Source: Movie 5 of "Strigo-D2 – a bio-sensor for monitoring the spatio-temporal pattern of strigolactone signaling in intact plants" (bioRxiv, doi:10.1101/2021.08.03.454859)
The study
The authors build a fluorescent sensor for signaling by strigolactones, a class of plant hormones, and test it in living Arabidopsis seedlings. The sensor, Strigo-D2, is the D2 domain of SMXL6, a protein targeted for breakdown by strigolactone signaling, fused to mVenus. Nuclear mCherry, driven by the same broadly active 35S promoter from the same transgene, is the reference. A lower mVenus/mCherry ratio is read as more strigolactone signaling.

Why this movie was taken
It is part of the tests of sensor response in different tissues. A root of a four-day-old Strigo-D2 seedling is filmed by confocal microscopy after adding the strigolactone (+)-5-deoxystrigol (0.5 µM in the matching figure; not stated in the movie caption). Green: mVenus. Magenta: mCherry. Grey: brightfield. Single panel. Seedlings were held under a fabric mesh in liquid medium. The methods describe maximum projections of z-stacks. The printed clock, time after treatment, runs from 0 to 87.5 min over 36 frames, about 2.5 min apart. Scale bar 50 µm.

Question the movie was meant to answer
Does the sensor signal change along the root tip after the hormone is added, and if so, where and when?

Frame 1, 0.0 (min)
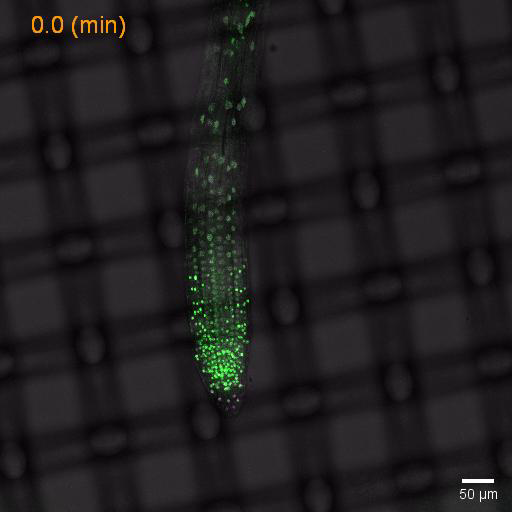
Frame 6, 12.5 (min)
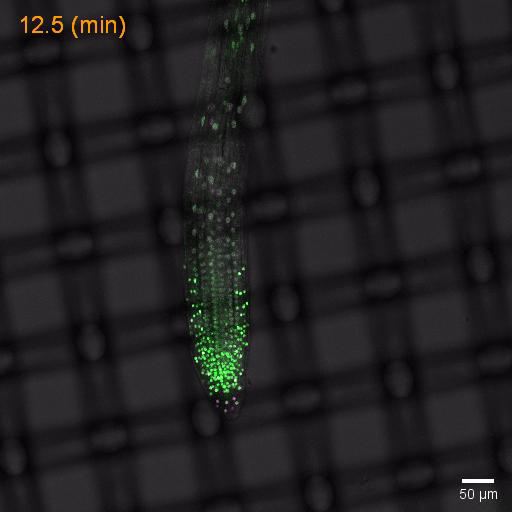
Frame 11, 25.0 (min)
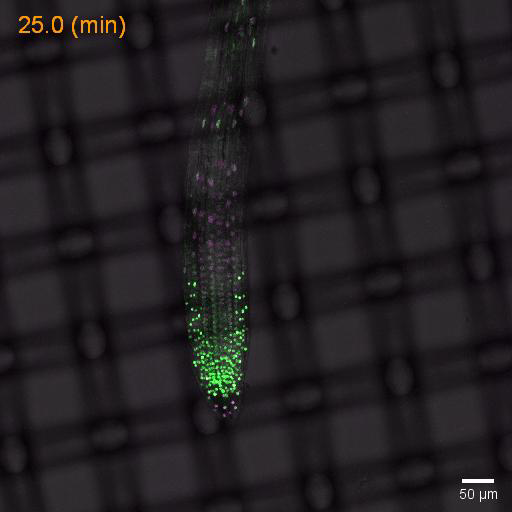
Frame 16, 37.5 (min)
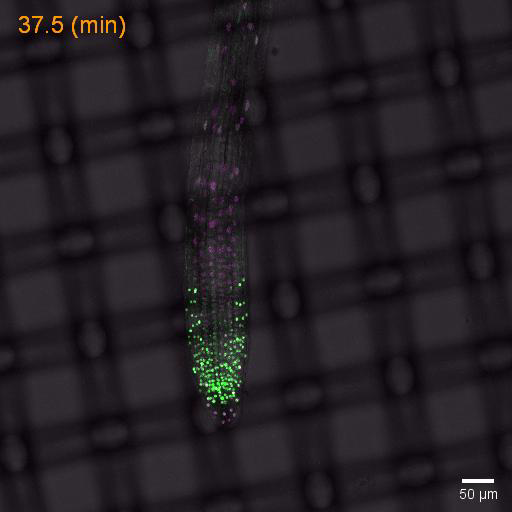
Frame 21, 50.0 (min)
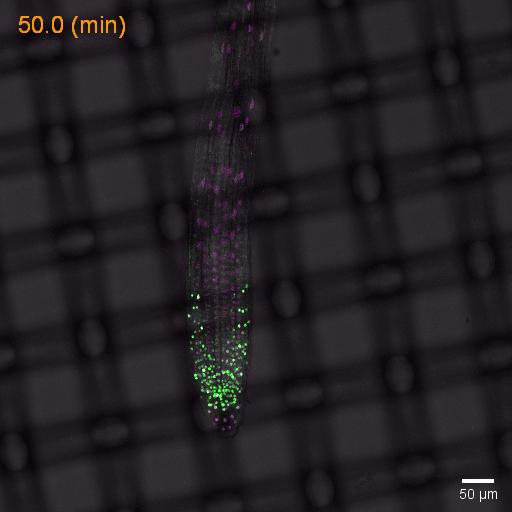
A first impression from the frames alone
The uppermost outer nuclei keep the sensor through the whole treatment. Seen: these nuclei stay strongly mVenus-positive to 87.5 min, while inner files at the same level, flank nuclei closer to the tip and finally most of the tip core lose mVenus. They lie at the root surface and receive the same scans, so late hormone arrival and uniform bleaching explain them poorly. The earlier summary reports a similar ring in another root-tip movie. Established: the last lateral root cap cells undergo programmed death at the meristem edge (PMC11556792). Inference: they may lack D14 or MAX2, have low proteasome activity as they approach death, or hold a very large sensor pool. mVenus is acid-sensitive, so its brightness suggests that the nuclei have not yet acidified.

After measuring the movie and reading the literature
Some outer root-tip nuclei resist hormone-triggered sensor loss
In two Arabidopsis roots given strigolactone, some small outer nuclei at the top edge of the growing tip (4 of 6 followed in one root; 16 of 35 nuclei at that level in the other, against 4 of 100 nearer the tip) kept most of a hormone-sensitive reporter for 70 to 87 minutes; which cells they are, and why, is untested.

First, what is missing: no root cap marker, mock root tip, or D14, MAX2 or proteasome measurement exists for these roots, so cell identity and cause are untested.

Strigolactone makes cells destroy SMXL6. The sensor carries the vulnerable part of SMXL6 fused to mVenus, so a responding nucleus loses green. The source paper describes a smooth gradient, with responses fast in the older root and slow towards the tip. The first reader noticed outer nuclei at the top of the meristem that stay green.

They are there, though not all resist. In the main movie 4 of 6 tracked ring nuclei kept at least 70% of their mVenus and 2 lost half or more; bright outer nuclei just below kept about 40% (n=7 and n=4). Several nuclei nearer the tip also stayed bright, and inner nuclei at ring level varied widely.

Movie 4, a second root without brightfield, is clearer. Between 145 and 240 um behind the tip, 16 of 35 tracked nuclei kept more than 60% of their ratio, against 4 of 100 nearer the tip. Nineteen of the 35 did not. Among compact, mCherry-bright nuclei at that level 13 of 19 ended with a ratio above 0.8, against 4 of 45 others. Equally bright nuclei nearer the tip fell to 23% (n=81), so a large starting pool explains it poorly; shared scanning makes bleaching unlikely.

Position and compact form suggest the last lateral root cap cells, which die at the meristem edge. This is inference, because projections carry no depth. Dying cells acidify before their nuclei leak; these nuclei stay intact and bright, so execution has probably not begun. Low D14 or MAX2 is my leading guess (reporters show mainly inner tissue), but responding epidermis shows little reporter signal too. Low proteasome activity, poor hormone entry, or simply slower loss beyond 87 min all remain.

The paper shows the ring without naming it: bright dots persist in region R3 of Figure 6A, and R3 levels off near 0.33 while R2 falls to about 0.17. But the region lines look fixed while ring nuclei moved 67 um, about a region's height, so that curve partly reflects moving tissue. The nearest opened paper is the published version (PMC8774841), whose slow guard cells are the closest analogue. Searches of titles and abstracts found no description of these cells.

A decisive test is single-plane imaging with a root cap marker, a mock control, longer recording, and D14 or MAX2 expressed from a root cap promoter.

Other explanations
1. Slower loss, not failure (about 45%): 2 of 6 ring nuclei in Movie 5 lost half or more and band nuclei with starting ratio >=1 (n=20) fell to a median 0.73; guard cells in the same paper are late but finish. The movies stop at 80-87.5 min, so this is not excluded.
2. Low D14/MAX2 or no receptor import (35% as mechanism): fits the sensor logic; untested.
3. Low proteasome or energy supply near death (25% as mechanism): fits position and compact nuclei; untested. Loss of new synthesis alone would speed mVenus loss.
4. Late hormone entry (5-10%): surface position argues against; a wall or cuticle barrier on these cells is not excluded.
5. Large pool or saturation (10%): nuclei nearer the tip starting at mVenus >=80 (n=81) fell to 0.23 relative ratio, against 0.73 (IQR 0.51-0.85) in the ring band (n=17), unsaturated at the end. Initial saturation in ring nuclei was not counted separately.
6. Bleaching (3%): all cells share the scan; stable mCherry does not itself exclude mVenus bleaching.
7. Autofluorescent or dead nuclei (7%): they carry mCherry and move with the tissue; mVenus would dim on acidification.
8. Epidermis, not LRC (15-20%): in Movie 4 they lie among larger responding nuclei in a grid; a projection cannot prove depth.

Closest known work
Nearest: PMC8774841 (opened by passages), the published form of the source. Same: same sensor, the same root-tip movies, and the principle that neighbouring cell types respond at different speeds (guard against pavement cells). Different: guard cells finish by about 90 min, and the ring is not mentioned in the passages read. Left as new: a subset of outer nuclei at the shootward meristem edge that departs from the stated gradient.
PMC7615778 (opened by passages): same position; acidification and nuclear leakage in dying distal LRC; no strigolactone or induced degradation.
PMC11556792 (opened by passages): LRC death at the meristem edge; protein aggregates in smb-3 corpses; no hormone sensor.
PMC9073322, PMC13233607, PMC13172465 not opened (search summaries). Seven searches, of titles and abstracts only, returned no report of LRC cells resisting SMXL degradation.

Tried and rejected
Tracking Movie 4 from its t0 frame cut tracks from 125 to 72 and left 4 retained ring nuclei (relative ratio 1.07) against 9 lost ones; focus was readjusted after t0, so tracking was redone from 10 min. Backward tracking in Movie 5 held only 48 of 257 nuclei; forward tracking gave six ring nuclei and missed some in the right-hand row. Movie 5 mCherry follows mVenus in small nuclei, so its ratio was dropped. Selecting nuclei by final ratio is circular; the band-wide and compactness tests were added, but the compactness test uses the same frame as the ratio and includes mCherry brightness, and the area difference (10 against 41 um2) compares groups split by ratio.

